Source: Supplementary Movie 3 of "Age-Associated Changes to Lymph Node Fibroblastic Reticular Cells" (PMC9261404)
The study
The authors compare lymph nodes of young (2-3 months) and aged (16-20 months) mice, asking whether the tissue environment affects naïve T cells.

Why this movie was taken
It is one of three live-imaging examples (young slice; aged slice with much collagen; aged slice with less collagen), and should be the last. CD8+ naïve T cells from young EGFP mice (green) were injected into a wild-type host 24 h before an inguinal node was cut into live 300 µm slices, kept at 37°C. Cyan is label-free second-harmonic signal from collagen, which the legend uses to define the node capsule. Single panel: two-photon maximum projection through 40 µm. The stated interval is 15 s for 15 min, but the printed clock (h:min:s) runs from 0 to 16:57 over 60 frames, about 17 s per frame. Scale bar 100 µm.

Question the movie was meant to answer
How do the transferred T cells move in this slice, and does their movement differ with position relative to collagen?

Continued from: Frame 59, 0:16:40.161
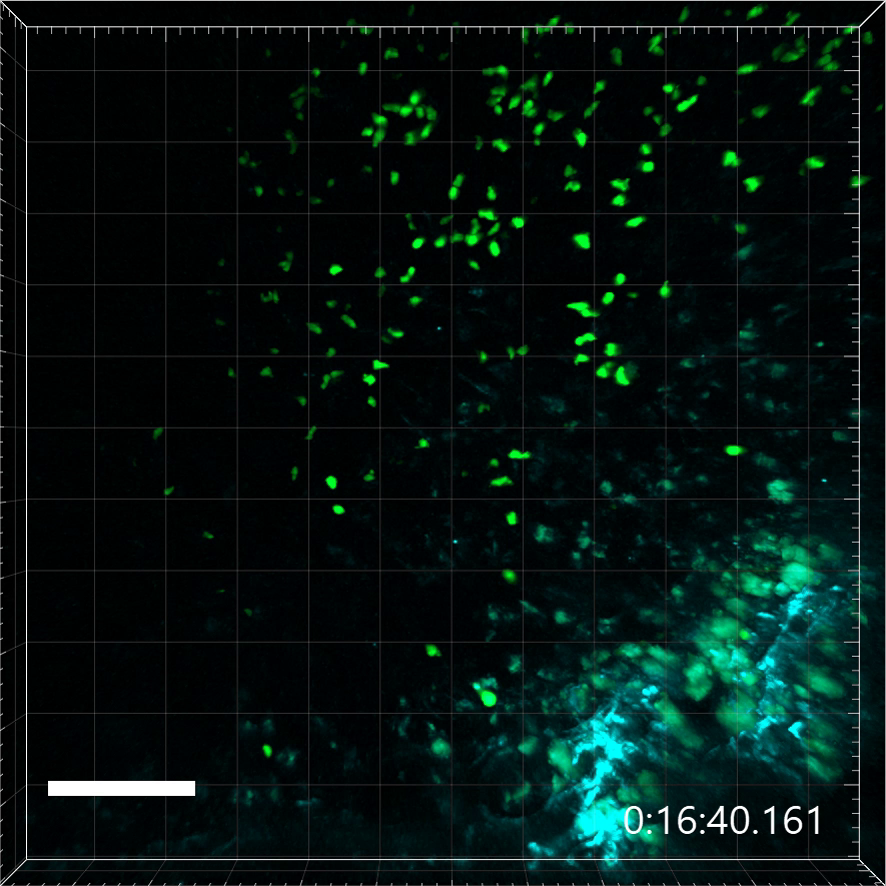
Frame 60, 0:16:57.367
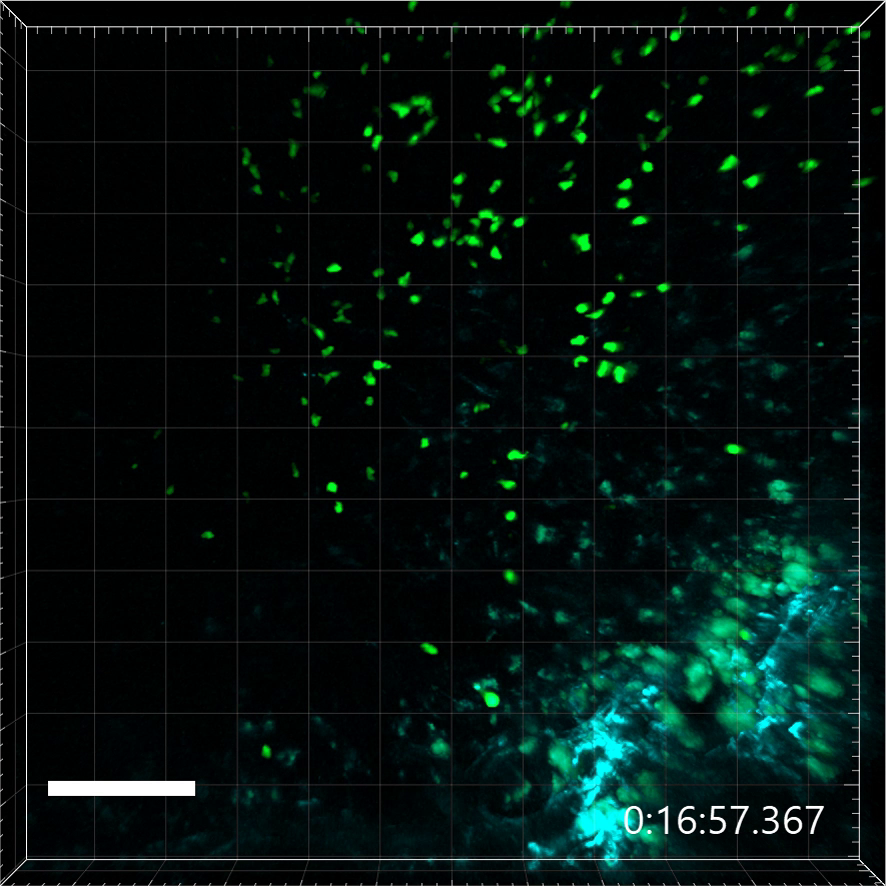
In this last 17 s the T cells mostly reshape rather than relocate, as expected: at about 10 µm/min a cell advances only some 3 µm, less than its own length. One bright T cell in the collagen-poor area changes from compact to lobed without moving, probably extending protrusions before choosing a path. On the fringe, two overlapping cells resolve into separate ones, while a bright neighbour dims sharply almost in place, probably sinking out of the imaged volume. Nearer the collagen, one cell elongates and another shortens, each shifting about 3 µm or less; the round cell beside the weaker collagen barely moves.

Overall, this host tissue supports naïve T cell crawling, pausing and brief meetings, with crawling possible even near collagen. Both density and speed differ with position: T cells thin out roughly tenfold toward the dense collagen, and the handful within about 80 µm of it typically shift only 2 µm in 100 s, against about 11 µm beyond 130 µm. So few cells, seen in projection, cannot say whether collagen itself slows them; host age needs comparison with other slices and animals.

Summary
Naïve T cells search a lymph node by crawling through its stroma, alternating travel with pauses and brief contacts. In other nodes, reticular fibres and the CCR7 ligands CCL19 and CCL21 support this [PMC4865483]; neither is labelled here. At 0:00 the transferred T cells are dense in a collagen-poor region, probably the T cell zone, and sparse toward the dense collagen. By 1:43 they are crawling independently, averaging about 9 µm/min in projection from frame to frame, with selected runs at 10–16 µm/min. Between 5:10 and 7:00 neighbours diverge, and over the whole movie the mean displacement along the collagen direction is indistinguishable from zero, arguing against a common flow. Groups form and loosen within about two minutes (8:20–10:04), and a chain on the collagen-facing fringe gathers by 12:04 and partly breaks up by 14:22. One cell there rounds up, then probably moves again by 16:40, so its pause was reversible. A few rounded cells near collagen stay local throughout. The search continues to 16:57 without slowing.

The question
The movie answers most of this. T cells crawl, pause and meet without a shared direction. Position matters for density: about 10 cells per 100 × 100 µm in the T cell area against fewer than 1 within 130 µm of the dense collagen. It also goes with speed. Cells within 80 µm of dense collagen typically shift about 2 µm in 103 s, those at 80–130 µm about 4 µm, and those beyond 130 µm about 11 µm. The near group is only a handful of cells, and slowness there is not absolute: one, motionless for nearly four minutes, then crawls about 25 µm away from the collagen (3:43–5:10). Stillness also occurs deep in the T cell area, where one cell stays within 6 µm for about ten minutes. Visible collagen fades by about a third without sideways drift, perhaps a change in depth, and projection hides vertical movement.

In the companion movies, the same measure gives about 11 µm per 100 s in the young slice, 10 µm here and 3 µm in the more fibrotic aged slice. Crawling in this slice thus resembles the young one, which fits fibrosis mattering more than host age alone; with one slice of each kind, this is only suggestive.

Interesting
First, T cells are also scarce in a broad area with little collagen, beside the T cell zone, at roughly a tenth of the core density or less. Collagen therefore cannot be the only factor. This may be a B cell follicle, where CXCL13 replaces CCR7 ligands, or simply poorly imaged tissue. The scarcity is clear; its cause is a guess. B220, CXCL13 and CCL21 staining of the same slice would test it.

Second, one border cell that hardly moves within the early intervals creeps about 22 µm toward the collagen by 16:57, only about 1.3 µm/min and mostly after 8:20, while another rounded cell stays embedded at dense collagen. Confinement, weak chemokine cues, damage or a different cell type could explain them. I am confident of the slowness, not of its cause. A viability dye, CD8 staining and 3D tracking would separate these.

Third, T cells group within roughly 30 µm of the same place at 0:00, 5:10 and 8:20. A dendritic cell or network junction might recruit them, but about one in ten equal areas of the T cell zone is at least as crowded over time, so chance or overlap in depth is enough. Labelled dendritic and reticular cells would test it.

